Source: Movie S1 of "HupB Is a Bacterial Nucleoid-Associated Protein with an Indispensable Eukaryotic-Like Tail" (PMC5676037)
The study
The authors examine how HupB, a mycobacterial relative of the bacterial DNA-binding protein HU with an extra C-terminal domain, is placed in living Mycobacterium smegmatis cells and along the chromosome, and what the C-terminal domain does. They use fluorescent fusions, single-molecule tracking and ChIP-Seq.

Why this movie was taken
It is part of the basic description of full-length HupB in live cells. HupB fused to EGFP (green) is made from its native promoter at its own chromosomal locus; the authors use the green signal to show HupB-DNA complexes. The grey image shows the cell outlines. Early log-phase cells were placed on solid medium in an IBIDI dish, with no drug treatment. Single panel, one image every 10 min; the printed clock runs from -30 to 170 min, with zero set at an event chosen by the authors. Red arrows are annotations added by the authors. Scale bar 2 µm.

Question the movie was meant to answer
Where is the HupB-EGFP signal inside the cell, and does its arrangement change over time as the cells grow and divide?

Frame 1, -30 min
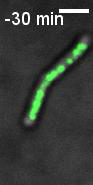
Mycobacterium smegmatis packs its single circular chromosome into a nucleoid without histones, relying on abundant small proteins such as HupB to bind and compact the DNA. HupB grips DNA through an HU-like N-terminal domain and a basic, lysine-rich C-terminal tail. Because HupB-EGFP is made from its own locus, its signal should report where DNA-bound HupB is concentrated. Mycobacteria elongate from their poles, the old pole usually faster, while sister chromosomes are replicated and drawn apart before a septum closes between them. The movie asks whether HupB stays with the DNA through that cycle and how its pattern is reshaped.

This cell is about 7 µm long, so it is probably late in its cycle, with replication well advanced or complete. HupB fills the cell's central axis as a chain of bead-like clusters and leaves both tips nearly empty, as expected for a protein held on the nucleoid rather than free in the cytoplasm. The chain is interrupted: a dimmer stretch at the bend separates one long block from the rest, and a small bead sits between clusters in the other arm. These gaps probably mark segregating DNA, or simply uneven compaction. No constriction is clear, so a septum cannot be placed yet.

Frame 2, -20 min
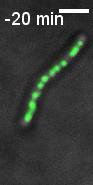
HupB now sits in a string of about nine or ten separate beads along the cell axis, where ten minutes ago it formed longer, merged blocks. The nucleoid is probably the same DNA folded into locally dense domains that shift as loops are compacted, transcribed and pulled apart. HupB can follow such shifts quickly because HU-family proteins generally bind and release DNA within seconds. Part of the change could be sharper focus or less saturation separating beads that were already there.

HupB also lies in distinct beads around the bend, where the chain was dim before, so that stretch now looks more like uneven compaction than a lasting division between sister nucleoids. A gap does persist in the other arm, between the cluster near that pole and the next bead, but one gap so far from midcell does not establish segregation. The tips stay nearly free of HupB, and the cell shows no clear elongation or constriction.

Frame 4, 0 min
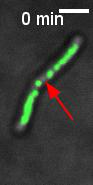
The two sister nucleoids are probably parting at midcell. HupB has split into two arrays of similar length, separated by a nearly empty gap of about 0.5 µm that lies almost exactly halfway between the tips. The arrow marks this gap, and the authors set their zero here; in their companion movie the same arrows mark sister chromosome separation. The chain near midcell had already loosened ten minutes ago, and the beads flanking the gap now sit about 1 µm apart. In mycobacteria generally, ParAB moves the newly copied origins apart, SMC helps organise each chromosome, and the terminus regions separate late. HupB binds mostly near the origin and sparsely around the terminus (PMC10028186), so the gap could still hold terminus DNA, and the beads beside it need not be the last DNA to leave.

Away from the gap, HupB has merged into long blocks, suggesting denser packing, although saturation could hide separate beads. The gap I noted in one arm at -20 min has closed, so it was a passing feature, while the likely segregation site lies just beside the bend. No constriction is clear, so HupB leaves midcell before any visible septum.

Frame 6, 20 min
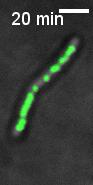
The two sister nucleoids stay separate at midcell, which makes real segregation more likely than a passing dip in compaction. The HupB-poor gap has lasted 20 min, but its flanking beads are still about 1 µm apart, so the separation is holding rather than widening. The cleared space could receive a septum, and FtsZ may already be assembling there, although FtsZ is unlabelled and no constriction is clear. Mycobacteria lack recognisable Min proteins and the classical nucleoid occlusion factors, so how the division site is matched to the DNA is less clear than in E. coli.

Within each half, HupB keeps rearranging. One long block has split into a pole-side cluster and a longer inner one, a break that persists, while the other has resolved into several connected clusters. One bead near the gap has merged into the neighbouring block, perhaps as late-segregating DNA is drawn into its nucleoid. The cell may be slightly longer, but the change is near measurement error.

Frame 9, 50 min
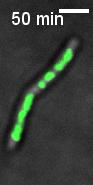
The cell's growth has picked up while its two nucleoids stay parted. It added only about 0.1 µm per 10 min up to 30 min, then about 0.3 µm per 10 min, lengthening from about 7.8 µm at 20 min to 8.4 µm. Both halves extend and the gap stays near midcell. In M. smegmatis generally, a new pole can switch from slow to fast growth partway through its life (PMC6978421); that, or recovery after placement on fresh medium, could explain the change. The halves share the new length differently: one HupB array has stretched by about 0.3 µm with its half, while the other has hardly changed and the HupB-free zone at its pole has grown by about 0.2 µm. The second pattern fits polar growth adding wall and cytoplasm beyond the DNA; in the first, the nucleoid spreads as its half grows.

At the division site, the bead on one side of the gap has merged into its neighbouring block and stayed there since 40 min. It was probably a late-segregating region being drawn into its nucleoid. On the other side a bead still stands apart, so the two sisters do not tidy up in step. The gap itself has barely widened.

The bend at this gap is unchanged, near 20 degrees, and no constriction is clear. The pole-side break I called persistent faded and returned, so it probably reflects fluctuating compaction.

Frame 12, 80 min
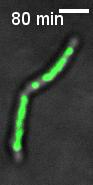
Both sister nucleoids are now lengthening with the growing cell, yet the HupB-poor boundary between them holds. The cell has gone from about 8.4 to 9.5 µm, and each HupB array has extended by roughly a tenth while the HupB-free polar zones have changed little. The array that lagged behind its growing pole earlier has therefore begun to spread too. The nucleoids may be spreading into new cytoplasm, or gaining DNA if replication has restarted before division; HupB alone cannot separate these.

On one side of midcell, the bead nearest the gap still has not joined its sister array. The cluster behind it merged into a long block by 80 min, leaving the bead isolated and slightly fainter. It is probably a late-organised part of the chromosome, but it need not be the terminus, where HupB binds sparsely. A thin, dim DNA link to the block could go undetected.

The bend has deepened from about 20 to 45 degrees over three successive images. A single abrupt step would be expected from the V-snapping of mycobacterial daughters after septation, so growth against the medium is more likely, and no constriction is clear.

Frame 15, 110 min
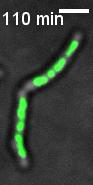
The sister nucleoids now look more completely parted. The bead that lingered beside midcell joined its sister array by 90 min and stayed there, and the merged cluster then shortened and thickened beside the gap. The neighbouring block had spread to meet the bead, so this was probably not simple retraction. It fits late-segregating DNA being gathered in and compacted, and favours the dim DNA link I allowed for.

The HupB-poor zone widened from about 0.8 to 1.2 µm, mostly by 100 min, leaving more room for a septum, though no constriction is clear.

The cell lengthened to about 10.3 µm, and both arrays extended roughly in proportion. Each is also breaking into shorter clusters, which could reflect local compaction or early separation of newly replicated DNA. Given how earlier breaks came and went, I would not yet call this a second segregation. One pole-side half has curved, probably from growth against the medium.

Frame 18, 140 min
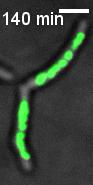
The edges of the two nucleoids move back and forth at the division site rather than withdrawing steadily. In the half whose pole end has curved, the HupB array first crept about 0.3 µm toward midcell, narrowing the HupB-poor zone from about 1.2 to 1.0 µm by 130 min. It then pulled back within ten minutes, widening the zone to about 1.4 µm. Over that step, two small beads merged into a thicker inner block and the array shortened, while its pole-side end barely moved. This looks like compaction toward the nucleoid's interior rather than the whole chromosome being carried poleward. It roughly restores the edge's position at 110 min, so a lasting withdrawal is not established. A shallow notch remains between the thick inner block and the pole-side block.

The other sister keeps spreading with its growing half. A narrow break near its pole, present since 100 min, opened to about 0.4 µm at 130 min and then largely closed, so it still gives no evidence of a second segregation.

The cell has reached about 11.5 µm, and both HupB-free polar zones have lengthened slightly, consistent with polar growth. The bend is a tight corner within HupB-poor cytoplasm and has not sharpened further. The pole of a neighbouring cell has entered from outside and is advancing toward it. A septum at the corner is increasingly plausible, but neither a constriction nor a cross-wall is clearly resolved.

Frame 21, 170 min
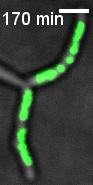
The half with the curved pole end is probably starting its own round of nucleoid separation, while both halves still elongate. At 160 min its HupB array parted at a shallow notch already present at 140 min, and the gap of roughly 0.5 µm persists at 170 min. The authors' arrow marks this break, 160 min after the midcell one. That is a plausible interval for one cycle, since M. smegmatis replication takes about 119 min with roughly 27 min until the next round (PMC6761567). The inner block moved toward the original division site while the pole-side block lengthened, so the new gap fits sisters moving apart, though its durability has little time to show. In other M. smegmatis cells, a second round of origin segregation can begin before the daughters separate (PMC6007833).

The original HupB-poor zone shrank from about 1.4 to 0.8 µm, with arrays on both sides spreading into it. The wide zone at 140 min was therefore a passing state. The corner itself has drifted over the last 30 min without an abrupt change of angle, and the neighbour's pole reaches it by 170 min. Contact could push or distort the corner, so its movement is no evidence of septation, and no cross-wall is resolved. The other array has a small break between beads only at 170 min, too brief to call segregation.

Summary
HupB helps organise the mycobacterial chromosome, and its EGFP fusion traces the nucleoid as it is divided between growing halves. From -30 to -20 min, HupB formed a shifting chain of clusters along a cell about 7 µm long. At 0 min a HupB-poor gap opened near midcell, probably as the sister nucleoids parted, and it never closed. Growth was slow until about 30 min, then ran at about 0.35 µm per 10 min, bringing the cell to roughly 13 µm by 170 min. The arrays extended with it, together filling a nearly constant three-quarters of the cell length, close to the 80% reported for growing cells (PMC10028186), and the poles stayed nearly free of HupB. The last bead beside the gap joined its array by 90 min. The gap fluctuated between about 1.0 and 1.4 µm from 110 to 150 min, then narrowed to 0.8 µm by 170 min, so the nucleoids did not simply withdraw from it. At 160 min the array in one half split, and it was still split at 170 min, probably beginning the next segregation. Septation is plausible, but no constriction or cross-wall was resolved. That does not rule out a septum: in M. smegmatis, visible envelope invagination followed the central septal spot by 160 min (PMC3438161).

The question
The movie answers the question partly. HupB-EGFP occupies the cell's central axis as beads and merged clusters, with nearly empty tips, throughout the movie. Its arrangement changes at two scales: clusters merge and split between successive images, while lasting gaps divide the whole array at midcell (0 min onward, clear at 50 and 110 min) and within one half (160 and 170 min). The first gap persists through growth; the second is seen only twice. Because DNA and septa are unlabelled, nucleoid association is inferred and the link to division cannot be timed. HupB binds sparsely near the terminus, so a HupB-poor gap need not be free of DNA. Saturated signal and 10-min intervals limit what can be said about individual beads. This is one cell lineage.

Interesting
First, the half with the curved end split its HupB array at 160 min, while the other half showed a pole-side break from 100 to 130 min that closed again and a small break at 170 min. The halves may run their chromosome cycles out of step, perhaps because they inherited poles of different age. The companion movie hints at the same: its two halves are marked as separating sisters 20 min apart. I am moderately confident of the timing difference but not of its cause. Labelled ParB and replisomes, with pole age tracked over many lineages, would test it.

Second, the midcell HupB-poor zone narrowed between 140 and 160 min as arrays on both sides spread into it. Septation might have given each nucleoid its own compartment to spread in, but one array's own segregation or the approaching neighbour, which reached the drifting corner by 170 min, could explain it. Confidence is low; a membrane dye or Wag31 marker with isolated cells would help.

Third, the neighbour shows no HupB-EGFP along its visible 2 µm or so at 170 min. It may have an unusually long HupB-free pole, or lack detectable HupB-EGFP. Confidence is low because most of it is out of view; a wider field and a DNA stain would decide.

